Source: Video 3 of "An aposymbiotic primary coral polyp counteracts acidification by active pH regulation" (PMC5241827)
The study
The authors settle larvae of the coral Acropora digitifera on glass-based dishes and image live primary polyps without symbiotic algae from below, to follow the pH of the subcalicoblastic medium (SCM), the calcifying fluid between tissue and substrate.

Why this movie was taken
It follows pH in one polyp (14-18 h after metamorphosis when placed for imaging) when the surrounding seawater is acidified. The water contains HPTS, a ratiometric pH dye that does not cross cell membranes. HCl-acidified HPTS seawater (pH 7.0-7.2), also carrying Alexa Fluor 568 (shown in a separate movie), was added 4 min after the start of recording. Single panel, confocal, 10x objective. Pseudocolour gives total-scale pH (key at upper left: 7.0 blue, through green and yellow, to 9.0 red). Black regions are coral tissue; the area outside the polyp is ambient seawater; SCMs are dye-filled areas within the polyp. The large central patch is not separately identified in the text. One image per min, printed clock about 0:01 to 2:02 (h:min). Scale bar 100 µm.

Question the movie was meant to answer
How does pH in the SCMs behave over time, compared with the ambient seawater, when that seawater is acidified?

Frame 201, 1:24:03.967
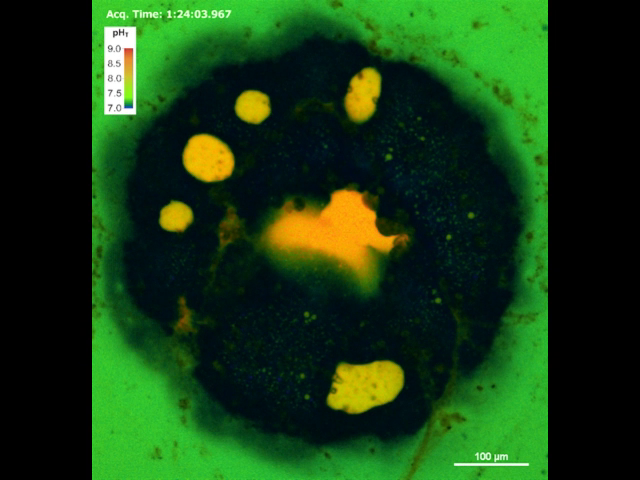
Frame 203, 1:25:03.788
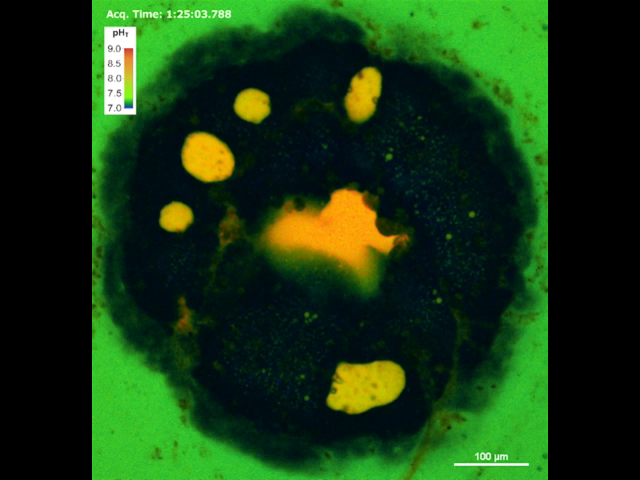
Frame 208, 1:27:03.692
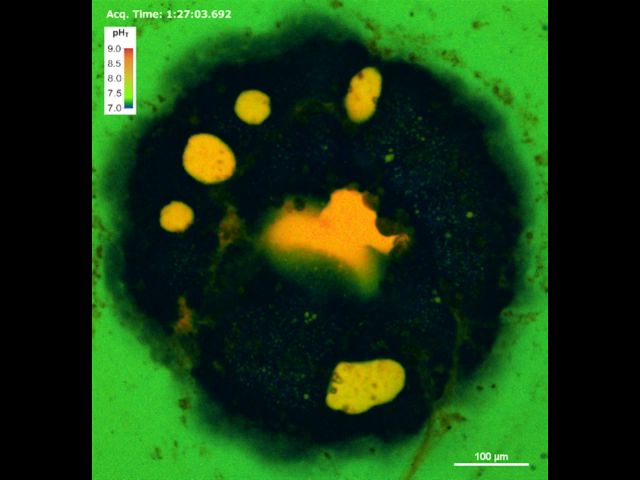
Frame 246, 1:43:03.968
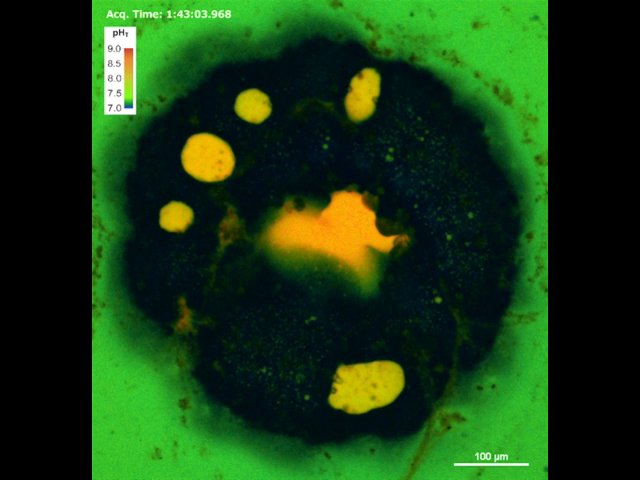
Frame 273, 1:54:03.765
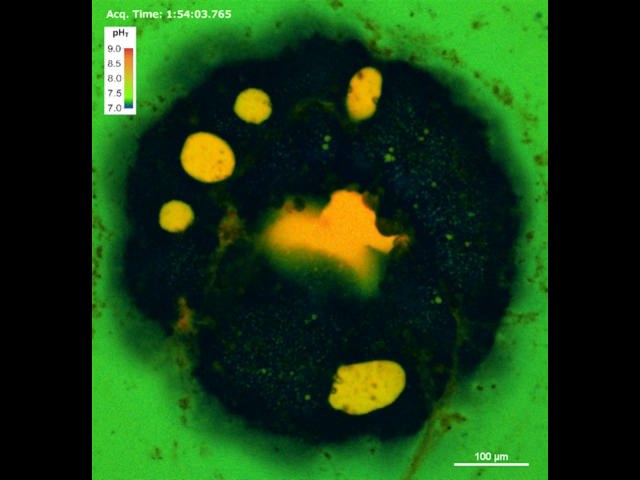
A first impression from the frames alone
A single SCM pocket starts to oscillate in pH once it has recovered towards its starting value. Seen: the outermost pocket is lowest, near 7.75-7.95, until about 68 min, then rises to about 8.3 by 87 min. From then on it swings, with highs near 87, 100, 110 and 117 min and lows of about 7.95-8.15. The middle trio pocket, a few tens of µm away, stays comparatively steady while the bath stays near 7.2. The last fall, from about 8.35 to 7.95 within roughly 4-5 min, approaches the speed of the first acid-driven fall. Inference: swings that appear only near the former set point look like delayed feedback, in which proton export switches down near a pH threshold while leak continues. This is also the smallest large pocket, so it would respond fastest to any change in flux. Intermittent leak or pulsed mineral deposition could also contribute. The background describes no oscillation.

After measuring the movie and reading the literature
Coral pH oscillation is real but already published
In one young coral, one of five measured marginal pockets of calcifying fluid shows four large pH swings from about 87 minutes after recording began in acidified seawater, and the authors already report, plot and name this oscillation in the same pocket.

Two tests limit the claim, so they come first. A regular period is not supported: the spectral peak is no sharper than autocorrelated noise would give (p = 0.47), and the intervals are 13, 10 and 7 min. The behaviour is not wholly private to one pocket: the four other marginal pockets account for 58% of its late variance.

What stands is this. Young coral polyps hold pockets of calcifying fluid more alkaline than seawater. When the bath is acidified, all measured pockets fall, then partly recover. In this one polyp, one of five measured marginal pockets then makes large swings, with peaks at 87, 100, 110 and 117 min at about 8.25-8.37, troughs at 7.98-8.16 and a last fall to 7.97. Its late variation is 0.10 pH against 0.02-0.05 in five other fluid areas, and the excess is there in the raw colour ratio. After removing what the neighbours share, swings at 88, 99 and 109 min remain, but the one at 117 does not. Outline and edge in the tracer channel do not rise with pH, which argues against focus. Tracer intensity correlates weakly (0.05 or 0.32, by method). The last fall is about half as fast as the first.

The mechanism is untested. Threshold feedback is possible, but the middle pocket stays at 8.2-8.3 without comparable swings, and the peaks do not reach the starting pH. Size is not enough: an almost equally small pocket is steady. Leak cannot be excluded, because the tracer has nearly equilibrated.

The outline of the polyp spreads four times (24, 50, 85, 115 min), with small pH rises in most marginal pockets; the spacing-preserving test gives p of 0.01-0.02 in four and 0.07 in the fifth. This may contribute to the 87 and 117 min peaks. It is one animal, and an optical cause remains open.

Other movies do not repeat the swings, but they are weak tests. Movie 4 stops at 60 min. In unacidified movie 1, none of 20 usable pockets had three or more specific peaks in 0-240 min.

The finding is in the source paper, the nearest known work. Its abstract and Results report acid-induced oscillations, in this polyp, in ROI 2, at about 90 min, in 5 of 19 polyps and none of 3 controls. Figure 2d plots and marks the same four peaks, and the movie legend is titled with them. Nothing in the observation is left as new. The feedback idea is an addition this movie cannot decide.

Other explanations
- Irregular wandering of pH rather than an oscillator: about 35%, as a description of the same real signal. For: AR(1) test p = 0.47. Against: three sharp rises of similar height.
- Intermittent paracellular leak as main cause: about 15%. No tracer step at pH falls, but the tracer has nearly equilibrated by 80 min, so it cannot exclude leak.
- Pulsed mineral deposition or acid release: about 15%. The authors suggest paused alkalization or acidic secretion for sudden drops in Fig 1g. Untested here.
- Small size as sufficient cause: about 10%. The uppermost pocket is about as small early and does not swing (SD 0.027).
- Polyp movement as main cause: about 15%. The outline spreads at about 24, 50, 85 and 115 min, matching the 87 and 117 min peaks but not 100 and 110.
- Focus, bleaching, saturation or display artefact for the large swings: about 5%.
These overlap and do not sum to one.

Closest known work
PMC5241827 (opened; source, nearest): same movie, pocket, peaks and conclusion. It suggests calcium signalling and leaves mechanism open; the pH-threshold delayed-feedback idea was not found there. Left as new: nothing in the observation; only an untested mechanism and a small movement association.
PMC5627507 (opened, passages): same species and preparation; contraction of small SCM pockets; no pH oscillation in the passages read.
PMC3103511 (opened, keyword passages): raised pH under Stylophora tissue; no oscillation passage found.
PMC6379376 (not opened; abstract in search): calcifying-medium pH under acidification; no oscillation mentioned in the part shown.

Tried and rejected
- Regular period: came out against (AR(1) p = 0.47), so 'oscillation' is used here only for repeated swings.
- Pure single-pocket behaviour: narrowed, because neighbours share 58% of the variance.
- Edge and area correlations in the pH movie (0.97, 0.79) as defocus: not supported by the tracer channel.
- First colour-key read hit the wrong columns; redone.
- Bath pH from hue sits at a coarse part of the key (constant 7.34), so only the plotted 7.2-7.4 is used.
- Random-time event test ignored autocorrelation; replaced by the circular shift, where top loses significance.
- Lag differences between pockets are too short a record for propagation.

